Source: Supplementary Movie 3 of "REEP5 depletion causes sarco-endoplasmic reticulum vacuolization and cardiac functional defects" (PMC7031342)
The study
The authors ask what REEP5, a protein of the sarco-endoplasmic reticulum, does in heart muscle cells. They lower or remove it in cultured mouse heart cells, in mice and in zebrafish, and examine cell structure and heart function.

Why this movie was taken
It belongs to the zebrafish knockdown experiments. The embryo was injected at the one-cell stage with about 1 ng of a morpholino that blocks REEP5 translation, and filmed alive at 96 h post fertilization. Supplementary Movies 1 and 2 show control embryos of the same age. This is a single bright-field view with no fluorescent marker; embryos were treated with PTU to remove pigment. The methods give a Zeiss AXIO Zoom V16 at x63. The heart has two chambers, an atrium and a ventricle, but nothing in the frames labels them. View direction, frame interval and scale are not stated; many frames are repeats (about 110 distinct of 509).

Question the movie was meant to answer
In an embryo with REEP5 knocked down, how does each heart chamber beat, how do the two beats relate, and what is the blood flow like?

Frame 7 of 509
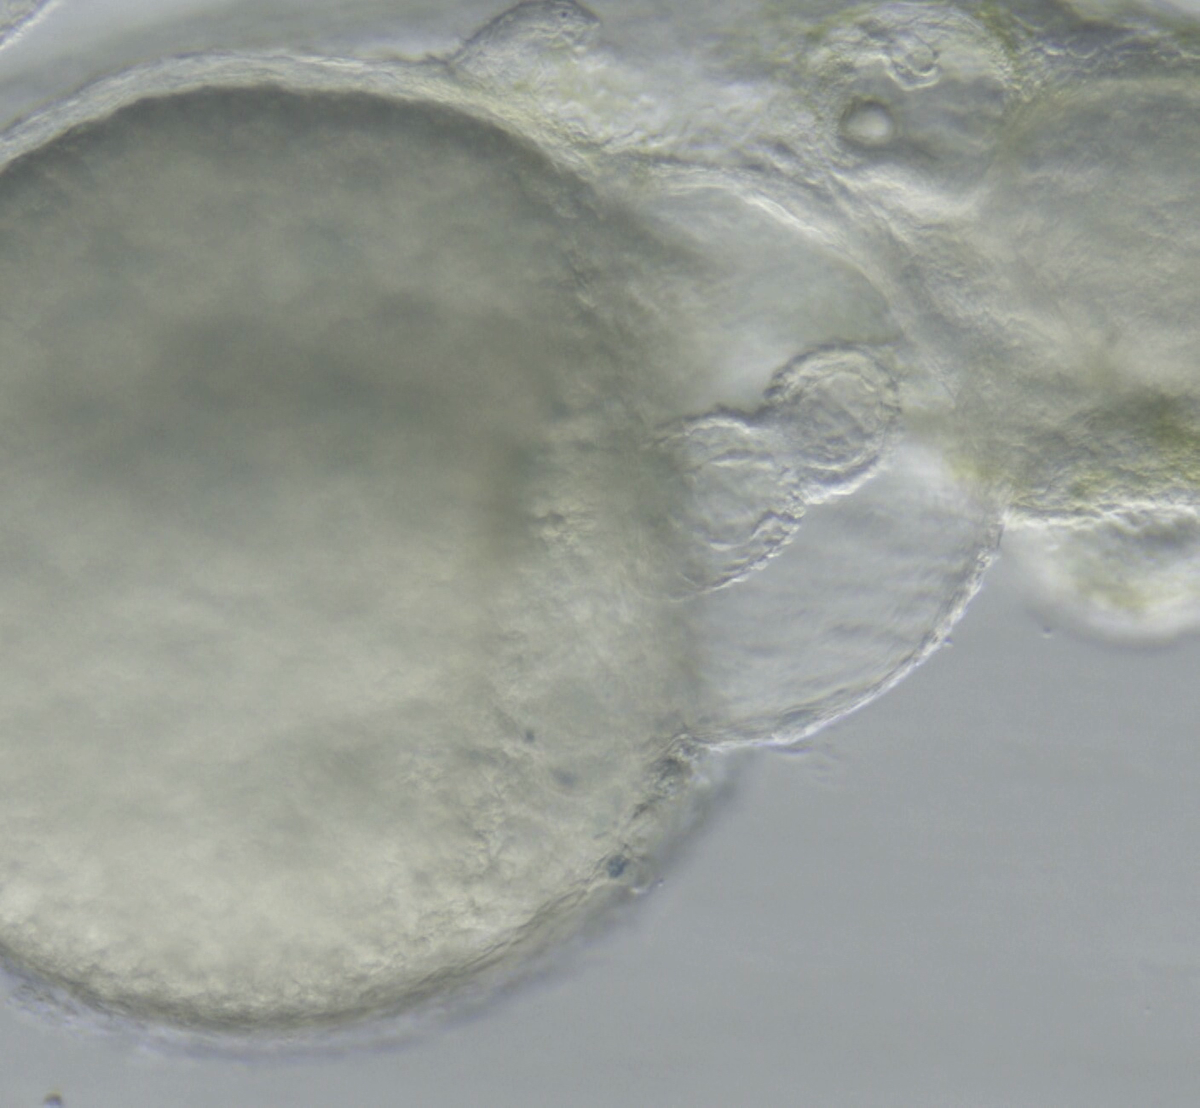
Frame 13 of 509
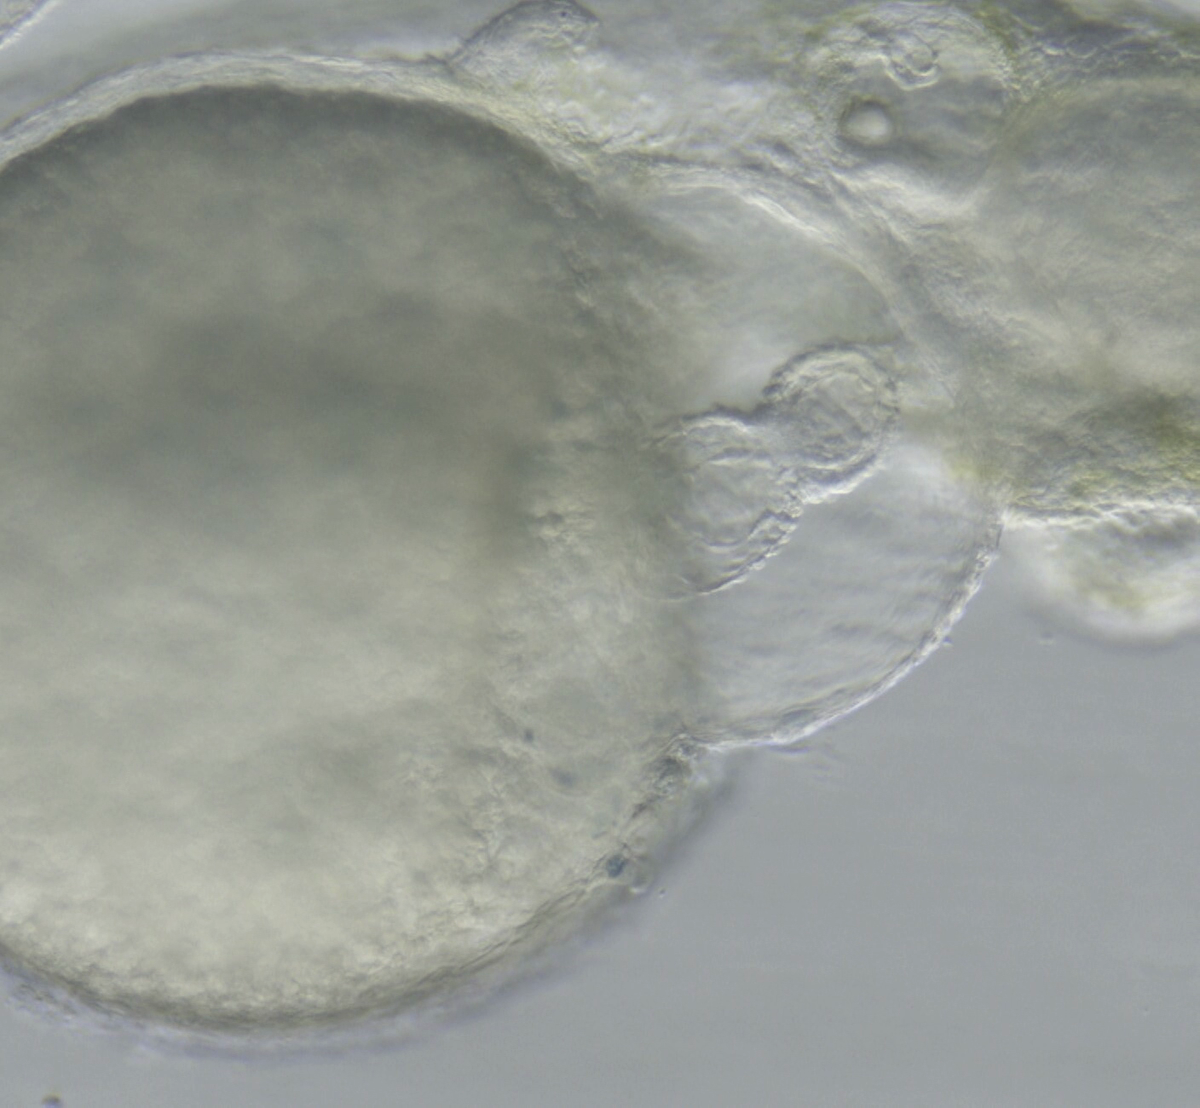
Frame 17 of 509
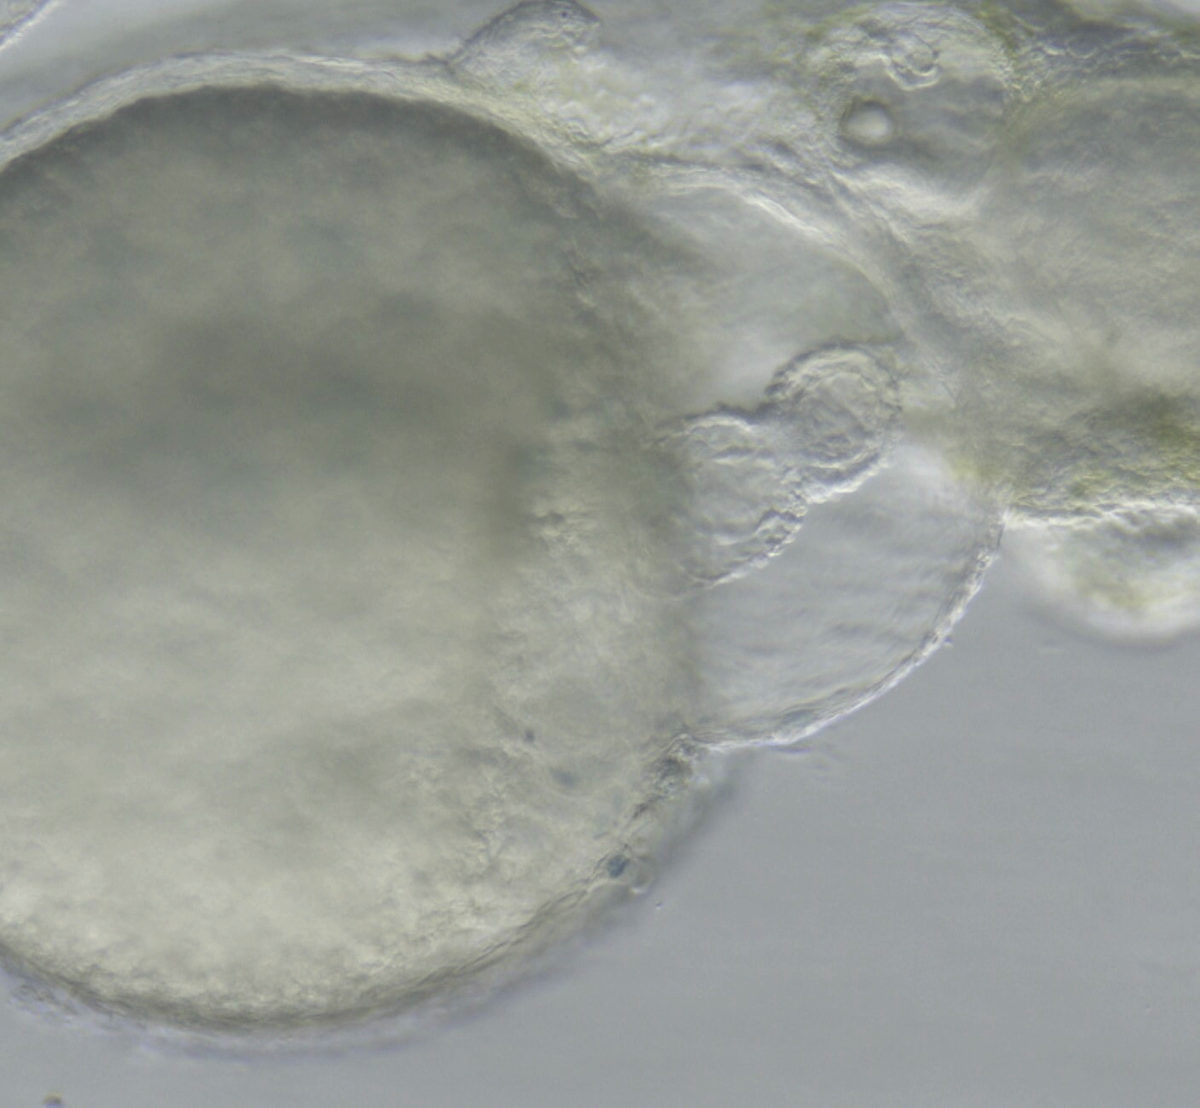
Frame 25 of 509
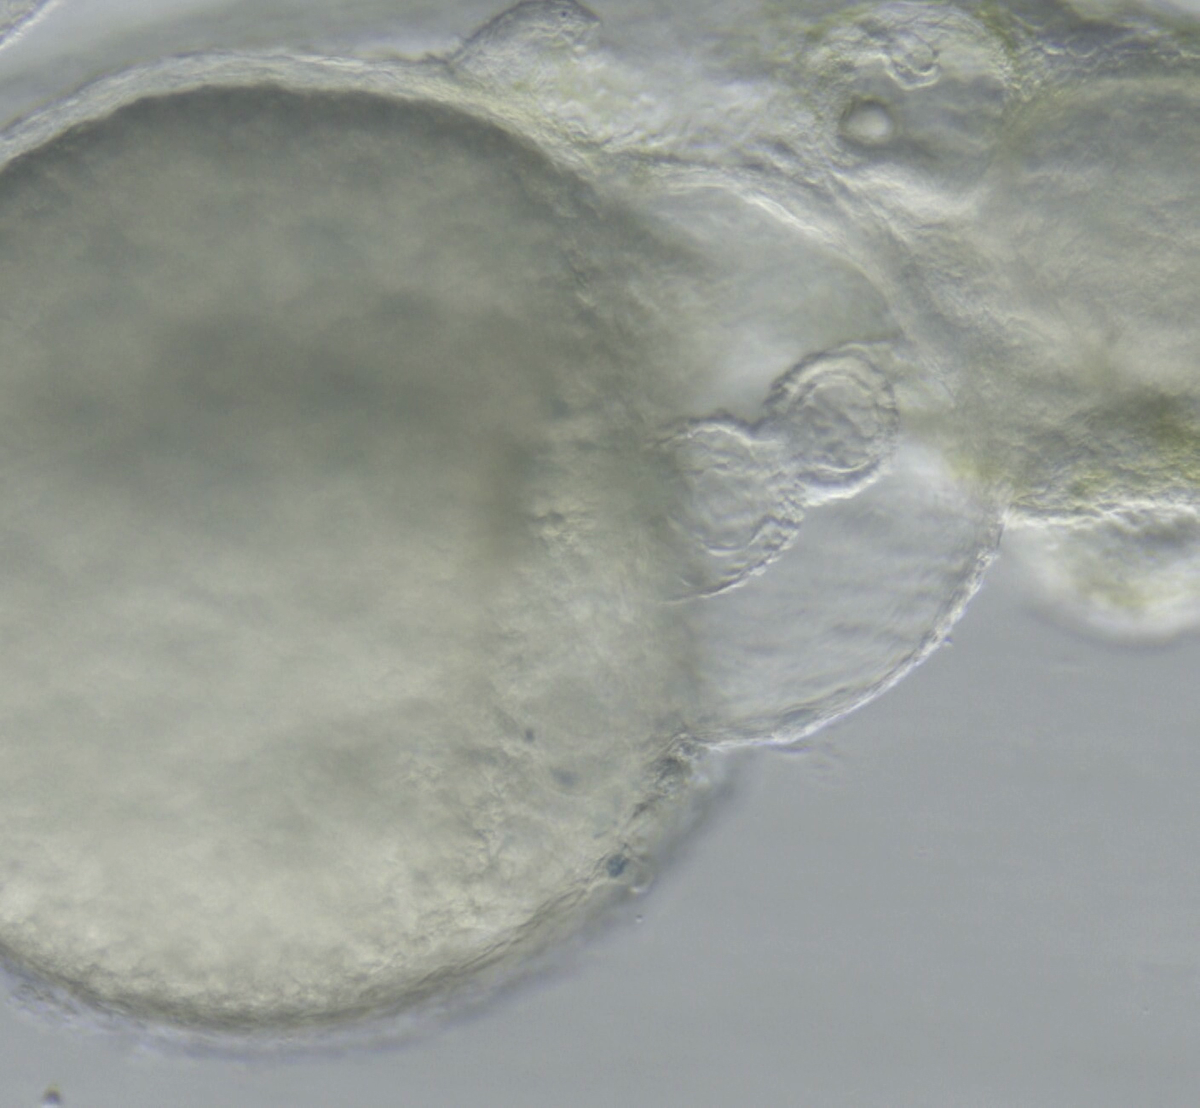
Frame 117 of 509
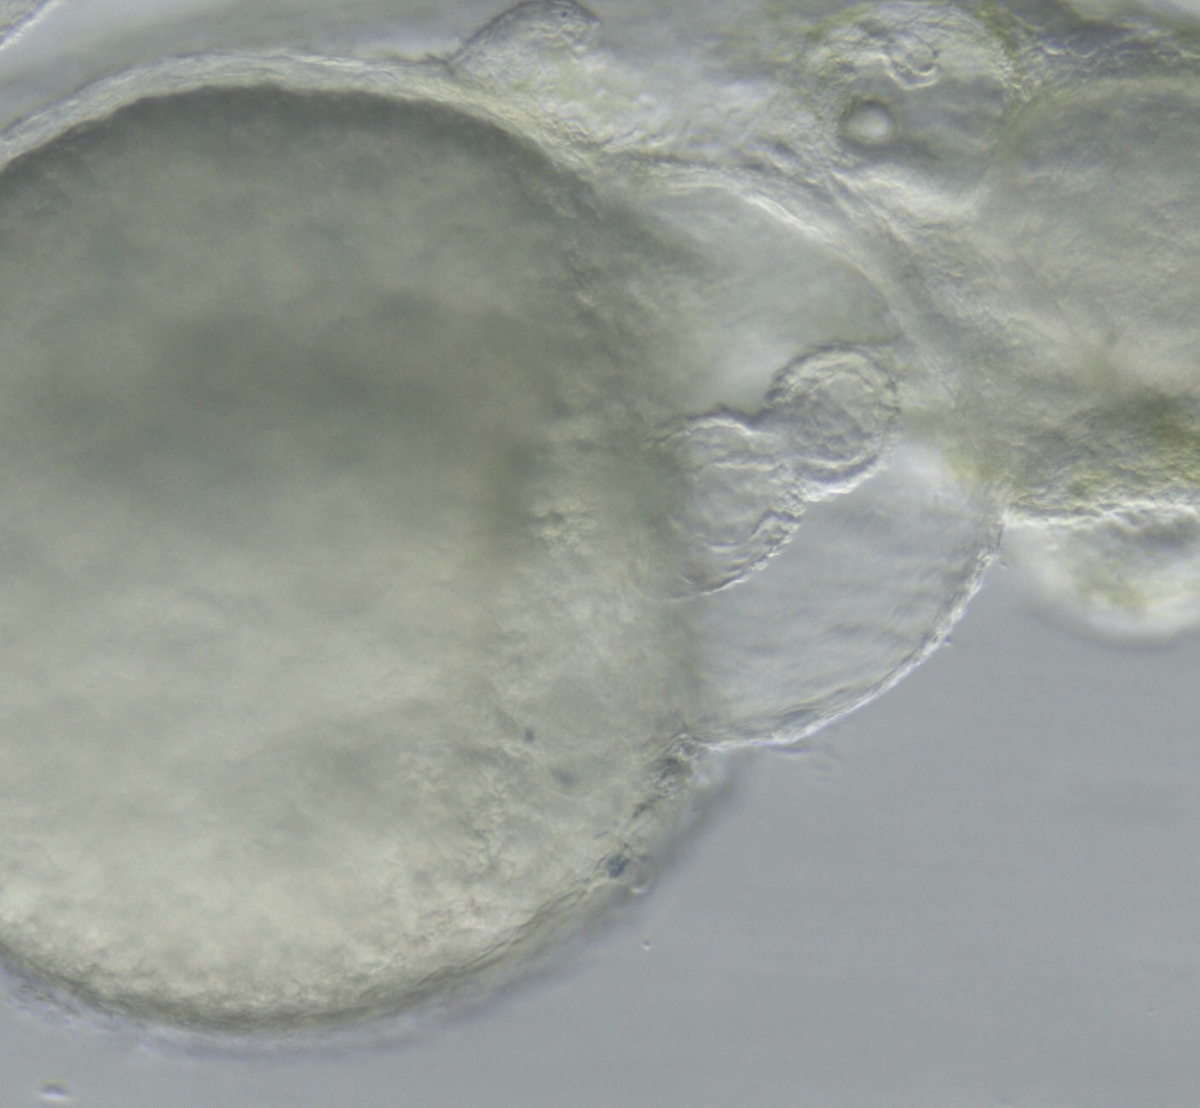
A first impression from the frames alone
The ventricle stays unresponsive for an extra atrial beat after its wall has relaxed. The ventricle's outer wall has let go by about frame 40, yet the atrial beat near frame 64 still draws no squeeze; the same happens at frame 337. A simple view, that the muscle is still contracted when the impulse arrives, explains only the first failure. Inference, three candidates: electrical or calcium-release recovery outlasts relaxation; the canal itself is the weak link; or the first blocked impulse penetrates partway into the canal and leaves it refractory for the second (concealed conduction). The last would make the second failure a consequence of the first and has not been considered in the notes.

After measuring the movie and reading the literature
Relaxed ventricle still ignores the second atrial beat
In one zebrafish embryo with REEP5 knocked down, the ventricle skipped two of every three atrial beats in all 7 cycles filmed, and at the second skipped beat its wall had long been relaxed, but the film cannot show which electrical or calcium cause is responsible.

What the movie cannot do comes first. It records neither voltage nor calcium, and none of its cycles lacks the first blocked beat, so no test of mechanism is possible. Only one wild-type-background morphant was available.

Within this embryo the observation holds. Wall tracking gives seven complete ventricular contractions of about 13 pixels, at a ratio of 2.996 atrial beats to one, with a steady delay of 8.5 +/- 0.8 frames. After the second unanswered atrial beat there is no squeeze in 7 of 7 cycles: the diameter stays at or above +0.6 pixels, while the same window after an answered beat reaches -12.7 to -13.9 in 7 of 7. Frames 64 and 337 are among them. The wall had then been relaxed for at least two contraction durations, so still-contracted muscle does not explain this failure.

The first failure is less clear. The atrium contracts while the ventricle is finishing relaxation (-1.9 pixels at the atrial peak against a plateau of -0.35), and the wall is almost relaxed when a response would begin (-1.1 at six frames). Because electrical arrival precedes movement by an unknown time, I withdraw the claim that contracted muscle cannot explain it.

One long recovery time, between two and three atrial cycles, is enough to give 3:1. Whether it lies in the canal, in ventricular repolarization or in calcium release is unseen. Concealed conduction predicts the same sequence and stays at 15%: allowed, not required.

No subharmonic appeared in four other movies. That supports 1:1 in control Movie 1, but it is weak for the crispants: Movie 5's ventricle is described as not contracting, yet its region moves at the atrial period, so passive motion can hide missing beats.

The paper reports the 3:1 ratio and suggests AV block. Fig. 7h plots crispants only. A morphant trace in the peer review file is small and irregular, with no 3:1 that I can read, so the exact pattern should not be extended to morphants in general. Supplementary Fig. 6i could not be obtained.

In zebrafish, 3:1 block is already listed for hiphop, and 2:1 block with long action potentials for breakdance; miR-19b morphants follow the same principle. What is left as new is a small point of timing in one embryo. Voltage mapping and optogenetic removal of the first blocked beat would decide the mechanism.

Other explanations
1. Concealed conduction (first blocked impulse resets the canal), about 15%. For: predicts the same 3:1 sequence in 7 of 7 cycles. Against: not required, and 0 of 7 cycles lacks the first blocked beat, so the deciding comparison never occurs. Canal motion cannot show penetration because the atrium pulls it.
2. Ventricle excited but not contracting; part of the 75% class, about 15 points of it. For: SR and calcium defects in the paper. Against: no twitch visible in 14 of 14 unanswered beats; a twitch below about 1 px or electrical activity alone would be missed.
3. Complete block with a ventricular escape rhythm at a matching rate, under 5%. Against: fixed delay in 7 of 7.
4. Aliasing or repeated frames, under 3%. Against: smooth phase fold of 7 cycles.
5. Morpholino toxicity or oedema: a rival for the cause, not for the rhythm. Untested here; raised by a reviewer. The authors report mRNA rescue.

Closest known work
PMC8779270 (review, opened), nearest for the rhythm: hiphop (atp1a1a.1) has a 3:1 atrial:ventricular ratio with AV block; breakdance (kcnh6a) has 2:1 block with prolonged action potentials. Different genes; the primary papers were not opened.
PMC7031342 (source, opened): same 3:1 morphant.
PMC5090966 (opened): miR-19b morphants, prolonged action potential and drug-sensitised 2:1 block; voltage measured there, not here.
PMC10969970 (opened): popdc1 S191F adult hearts, 2:1 block with longer AV delay.
PMC7278519 (authors' commentary): seen in search, not opened.
Left as new: only the beat-by-beat timing, i.e. that the second failure falls on a relaxed wall in 7 of 7 cycles of one REEP5 morphant.

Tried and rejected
PCA of chamber crops: contaminated by drift. Canal-patch tracking: jumped between false matches, not used. Phase-folded canal kymographs: passive pull dominates. Atrial interval changes around ventricular beats: none found (p = 0.50, n = 7; coarse sampling limits this). Subharmonics in 4 movies: none; this spectral test was not run on regions of the main movie, and regions in Movies 5, 6 and 10 were placed by eye, so passive motion could hide dropped beats.

Measurements against my reading: at the first failure the wall is measurably short of full relaxation, so my earlier claim that contracted muscle explains neither failure was too strong and is withdrawn for the first failure. In Movie 5 the ventricle region moves at the atrial period although the legend says it does not contract, showing that the spectral test cannot prove 1:1. The morphant trace in the review file does not show a clear 3:1. One ventricular interval is long (70.8 versus 67.1-68.1). Absolute times not assigned.

